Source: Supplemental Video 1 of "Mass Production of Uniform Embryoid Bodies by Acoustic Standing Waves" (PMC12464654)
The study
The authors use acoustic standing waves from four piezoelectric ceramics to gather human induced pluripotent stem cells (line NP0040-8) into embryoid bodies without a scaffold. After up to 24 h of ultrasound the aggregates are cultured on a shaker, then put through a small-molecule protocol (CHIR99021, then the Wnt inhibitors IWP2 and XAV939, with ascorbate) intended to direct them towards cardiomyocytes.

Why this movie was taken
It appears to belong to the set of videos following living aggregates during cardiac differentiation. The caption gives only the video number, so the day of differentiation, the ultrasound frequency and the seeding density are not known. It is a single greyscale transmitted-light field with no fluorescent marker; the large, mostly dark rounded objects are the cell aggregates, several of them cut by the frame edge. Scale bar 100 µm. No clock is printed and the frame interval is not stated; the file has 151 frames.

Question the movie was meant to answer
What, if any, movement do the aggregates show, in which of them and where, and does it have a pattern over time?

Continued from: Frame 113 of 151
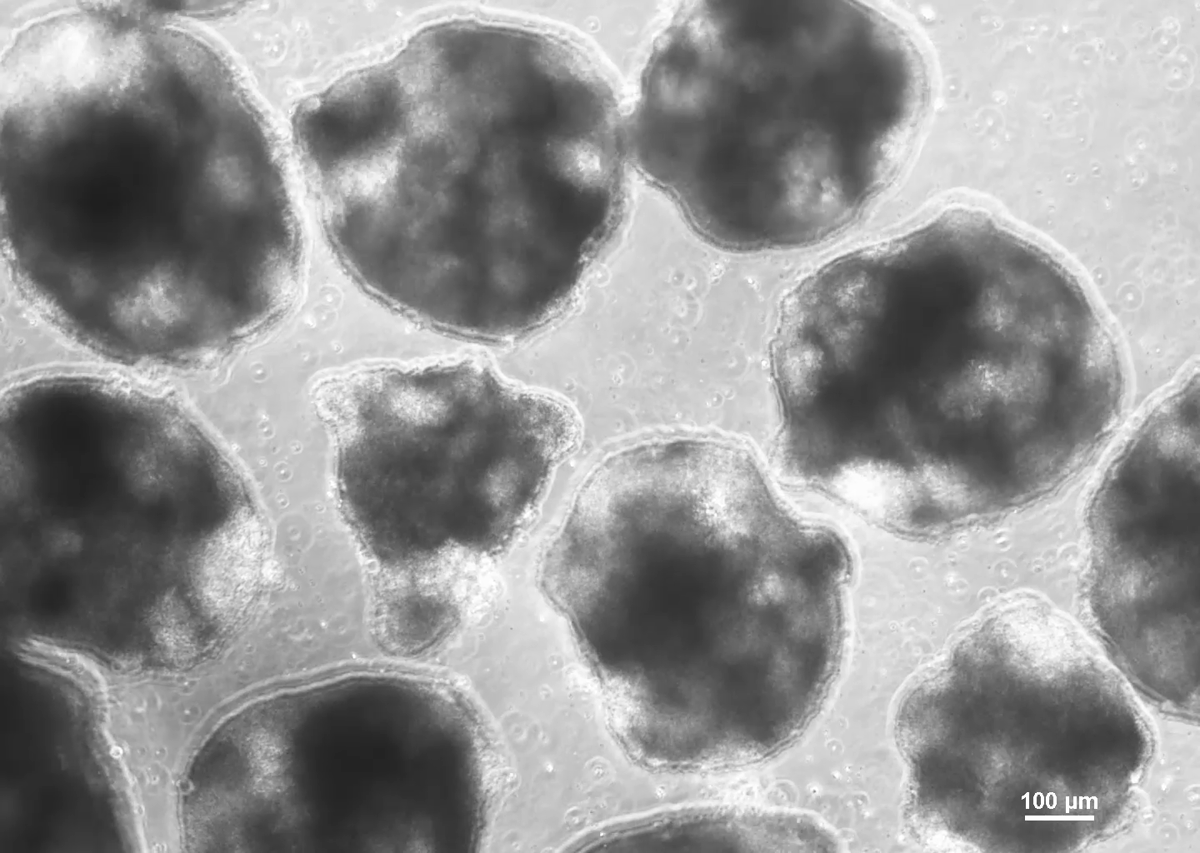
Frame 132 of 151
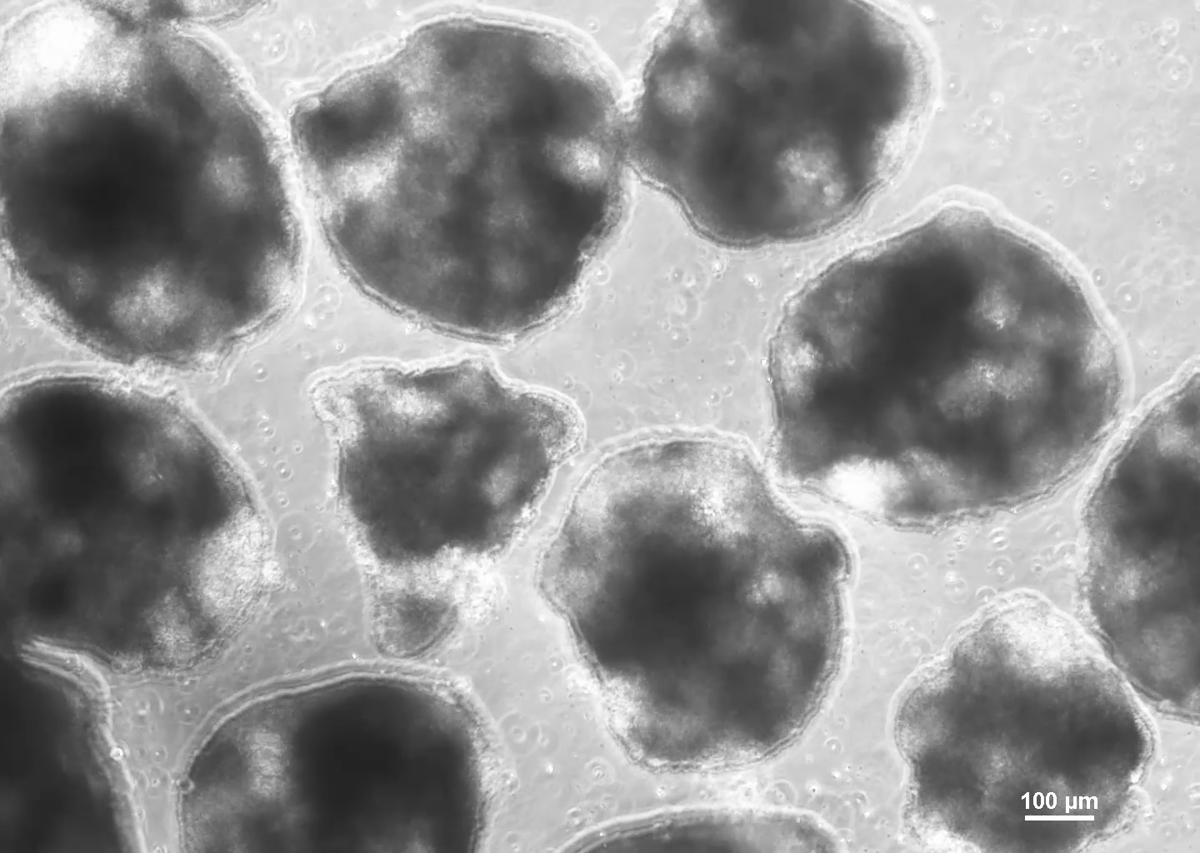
The large right-hand aggregate contracts a fifth time. It is relaxed through frame 126, then by frame 129 dense tissue breaks up its lower pale zone, the left interior changes, and the lower wall moves in, by about 12 µm at frame 132. Its intervals remain 27-28 frames, as expected of one steady pacemaker driving the same cardiomyocyte network.

Its lower neighbour draws in its upper-left margin and darkens its granular zone at about frames 115-118, recovering by frame 123. That pull trails the large aggregate's previous one by about 15 frames, up from 9 at first; this lengthening lag further weakens electrical coupling.

Almost every other aggregate also fires once or more in this longer stretch. The lower-right one pulls by frame 117, its fifth time, again after 28 frames. The left-edge one pulls at frame 123, about 29 frames after its last, the lower-left one at frame 122 after 32, and the right-edge one bulges at frames 120-128 after about 38. The small lobed aggregate starts a fourth contraction at frames 129-131, some 37 frames after its third. The upper-right, corner and bottom-edge aggregates cycle faster throughout. Only the upper-middle one rests.

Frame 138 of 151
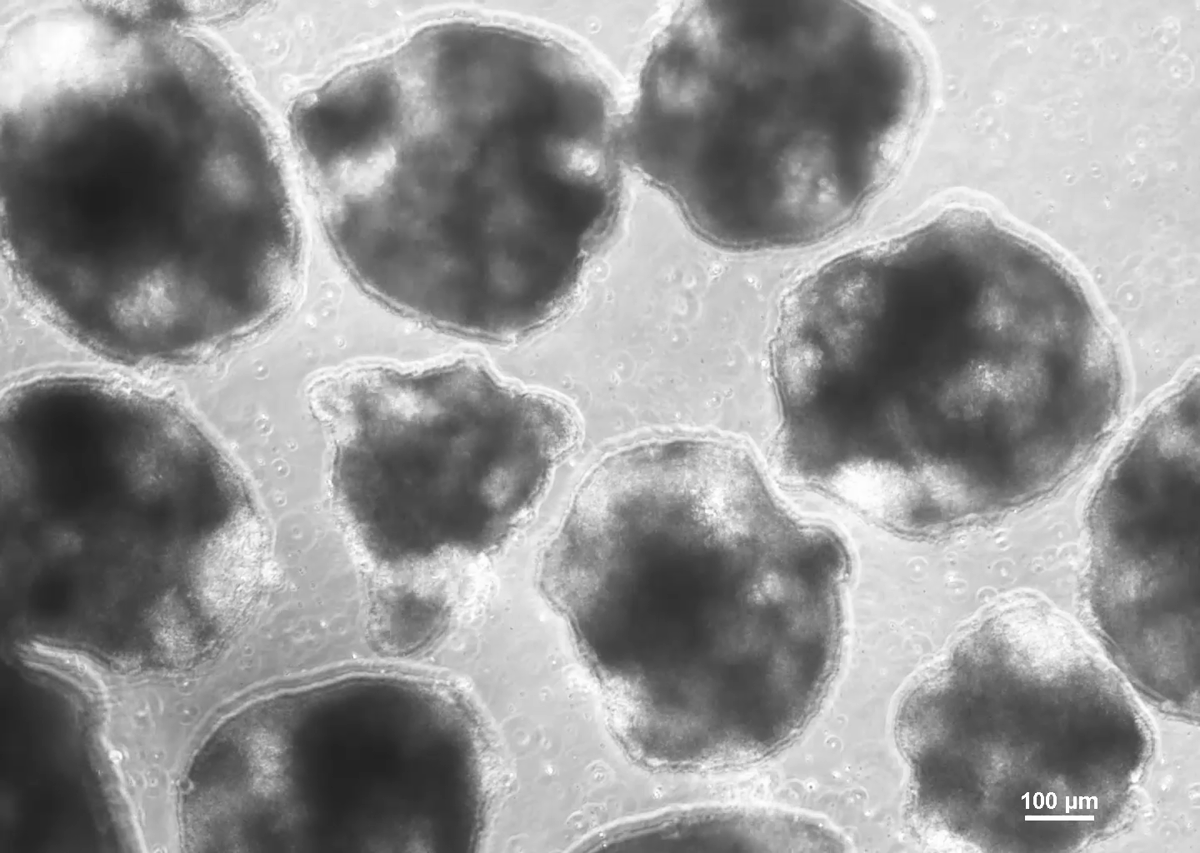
The large right-hand aggregate goes through its fifth relaxation. Its left interior regains its pale patches, mainly from about frame 135, while the lower pale zone spreads sideways and the lower wall moves outward by roughly 10 µm. Recovery is again slower than the three-frame pull, as expected if cardiomyocytes are clearing calcium while stretched tissue recoils. The lower zone is not yet fully open.

The upper-middle aggregate begins a fourth contraction around frames 136-138, about 37 frames after its third, as its left patch becomes compact and its flank starts to straighten. The upper-right aggregate dims its left patch almost at the same time, but it has done so twice since their last overlap without a response from its partner. The delay between them has shrunk again, to less than one frame, so two drifting rhythms fit better than conduction.

The small lobed aggregate continues the contraction it began near frame 130: its left wall and bud shift outward by several µm, reaching their broadest near frame 138. It started about seven frames before the upper-middle one. The upper-left cap begins to dim, about 28 frames after its last dimming.

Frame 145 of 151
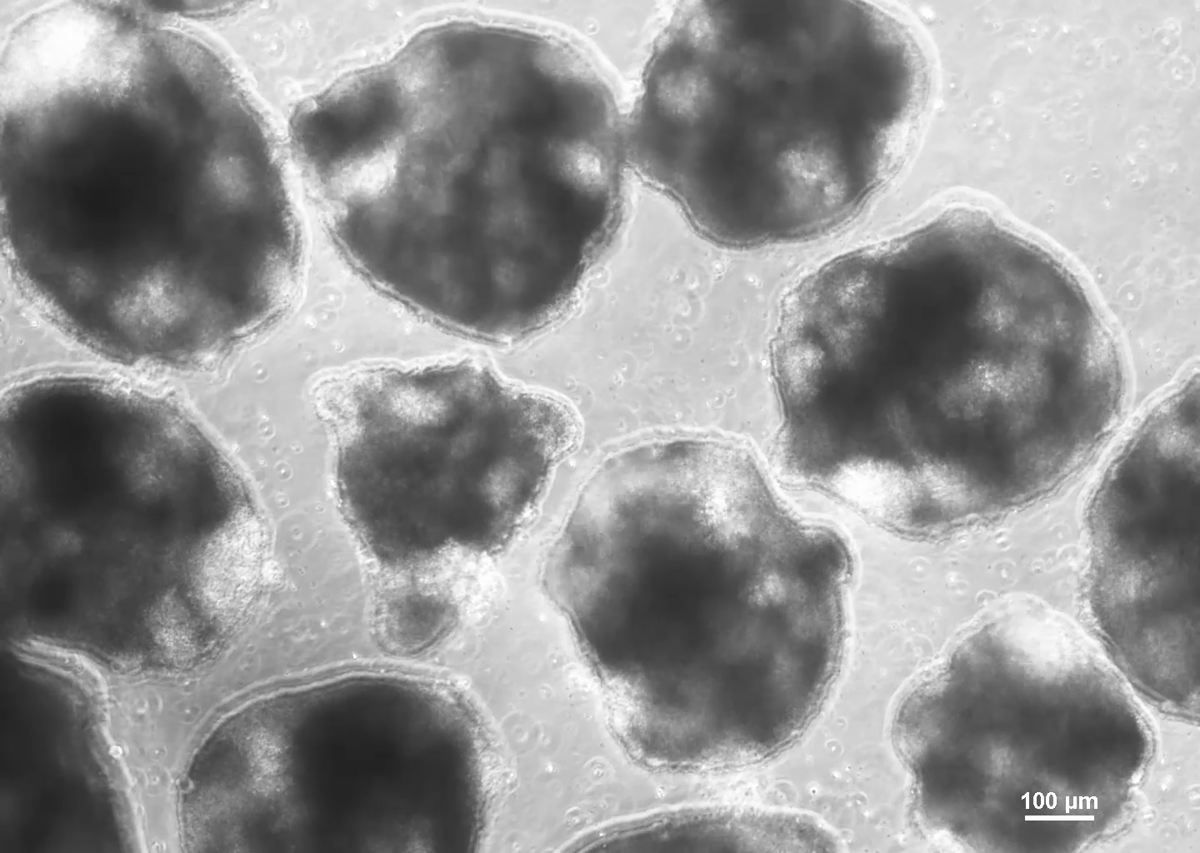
The upper-middle aggregate completes its pull while the small lobed one relaxes, so two slow aggregates pass each other in opposite phases. By frames 140-141 the upper-middle flank is straight and drawn in by about 15 µm, and it begins to let go only near frame 145. The small aggregate's left wall moves back in from about frame 140 and its lobes turn granular as it returns to its narrow resting shape. Both have cycles near 37 frames, but the lobed one starts first, by nearly 9 frames at first and under 7 now. That shrinking lead suggests two similar pacemakers, not one shared impulse. The upper-right aggregate regains its left patch at about frame 143, on its own faster cycle.

By frame 145 the large right-hand aggregate's lower neighbour draws in its upper-left margin, about 30 frames after its last pull. It now trails the large, relaxed aggregate by about 17 frames, as expected of independent pacemakers. The lower-right wall also starts inward, for the sixth time and again after 28 frames. The upper-left cap dims through frame 140 and is recovering by frame 145.

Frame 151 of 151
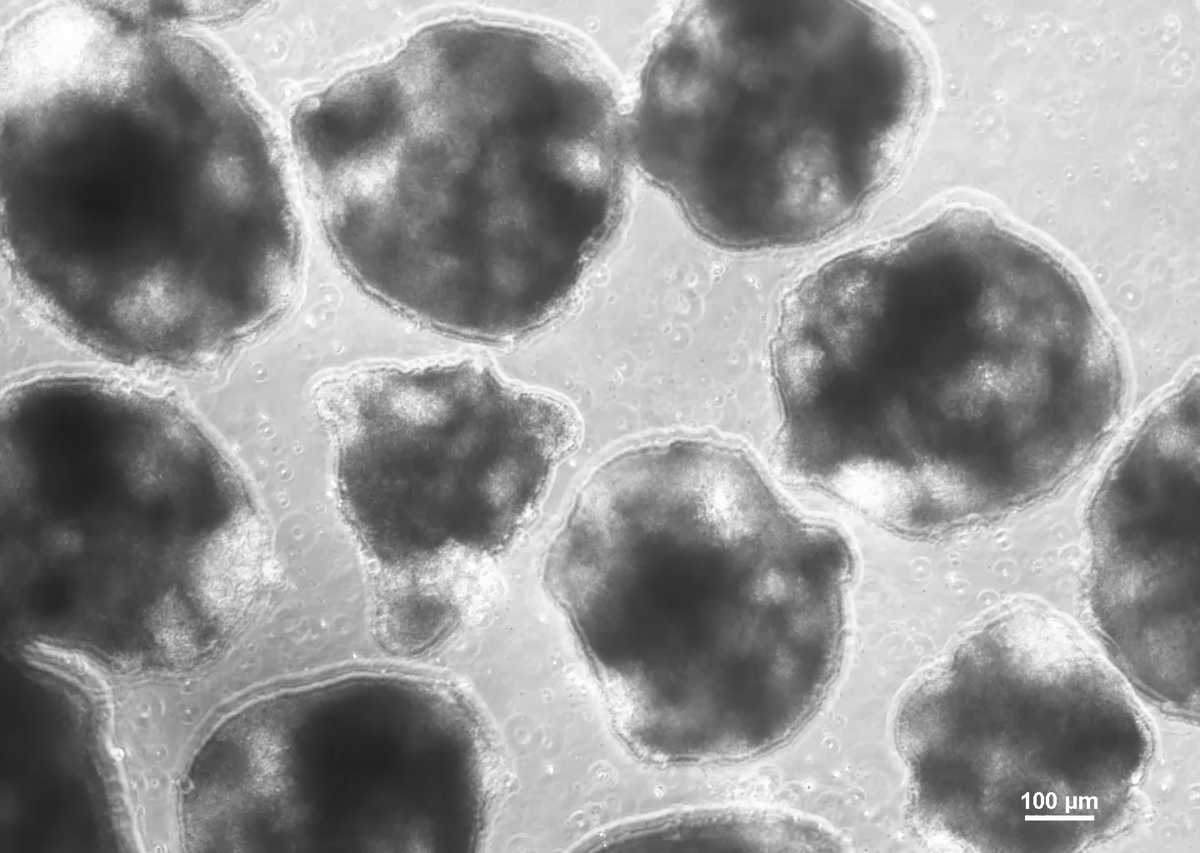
The upper-middle aggregate relaxes: its lower-left flank rounds and its left pale patch dims and spreads, after straightening within a few frames near frame 139. Fast pull and slower return have now been seen in four cycles. The lower-right aggregate's wall reaches its full inward position of about 18 µm near frame 148 and is about halfway back by frame 151. The large right-hand aggregate's lower neighbour also peaks and starts to recover, while the upper-right, corner and bottom-edge aggregates pull again. The small lobed aggregate and the large right-hand one stay at rest, the latter about 23 frames after its last onset.

Across the movie, all twelve of the larger aggregates in view deform locally and reversibly at fixed sites, each with its own steady period: about 12.6 frames in the upper-right one, about 16 at the corner and bottom edge, 27-32 in most, and about 37-38 in the upper-middle, small lobed and right-edge ones. They do not beat together, even where they touch. Cardiomyocyte networks with separate pacemakers best explain this, but without a marker or frame interval, neither cell identity nor real beating rate is established.

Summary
These aggregates of human iPS-derived cells behave like small pieces of spontaneously contracting muscle. Known from other work, cardiomyocytes fire without nerves, calcium release shortens their actin-myosin, and gap junctions make a connected patch pull as one.

The clearest example is the large right-hand aggregate, whose lower wall drew in by about 12 µm near frames 17, 45, 72, 101 and 129. Each pull took about three frames, with a short hold and a recovery of about five frames plus a slow tail, probably reflecting calcium clearance and elastic recoil. Its lower neighbour pulled near 26, 56, 86, 116 and 146, the lower-right aggregate near 4, 32, 60, 88, 116 and 145, the left-edge one near 6, 35, 64, 93 and 123, the lower-left one near 25, 57, 89 and 122, and the upper-left cap dimmed near 28, 55, 83, 110 and 138.

Three aggregates were slower: the upper-middle (near 28, 64, 101 and 138), the small lobed (starting near 18, 55, 92 and 130) and the right-edge one (near 9, 46, 84 and 122). Three were faster: the upper-right one cycled every 12.6 frames, and those cut by the corner and bottom edge about every 16. Tissue returned close to its starting shape between pulls, with no lasting compaction.

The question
The movie answers clearly that all twelve of the larger aggregates in view deform repeatedly, locally and reversibly. In the large right-hand aggregate, compare rest (frames 1, 113, 151) with pulling (45, 74): the lower pale zone closes and the wall moves in while the upper border holds. Each aggregate keeps one steady period, from about 12.6 to 38 frames, without common timing. The evidence about where the pull arises is weaker for the right-edge, corner and bottom-edge aggregates, which are cropped, and for the small lobed one, whose movement is only several µm. Cause is answered only partly: self-paced cardiomyocyte contraction fits best, but nothing here identifies the cells. Without a frame interval, beats per minute cannot be given.

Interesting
1. The large right-hand aggregate and its touching lower neighbour drift out of step, the lag growing steadily from 9 to 17 frames. Contact without electrical coupling would explain this; I am fairly confident. In other work, cardiomyocytes in direct contact synchronise within dozens of minutes, and compressed pairs of cardiac spheroids can synchronise mechanically (PMC8313529), so this contact may be recent or blocked by a non-muscle surface layer. Simultaneous calcium imaging, then connexin 43 staining at the contact, would test it.

2. The touching upper pair seems to act together every 37 frames, but the upper-right one beats about three times for each pull of its partner, and the delay between their nearest movements shrinks from nearly 4 frames to under 1. Two independent rhythms near a 3:1 ratio fit this; partial conduction would need a fixed delay. Confidence is moderate, since only four overlaps were seen. A longer recording, or voltage imaging before and after separating them, would distinguish these.

3. Rates differ threefold between aggregates sharing one dish and protocol. Differences in the number or type of pacemaking cells are a guess; the rates themselves are secure. Isolating single aggregates, recording their rates, then staining for HCN4 and troponin T would test it. Deformation also recurs at fixed sites, often beside pale tissue, so muscle may occupy only part of each aggregate.

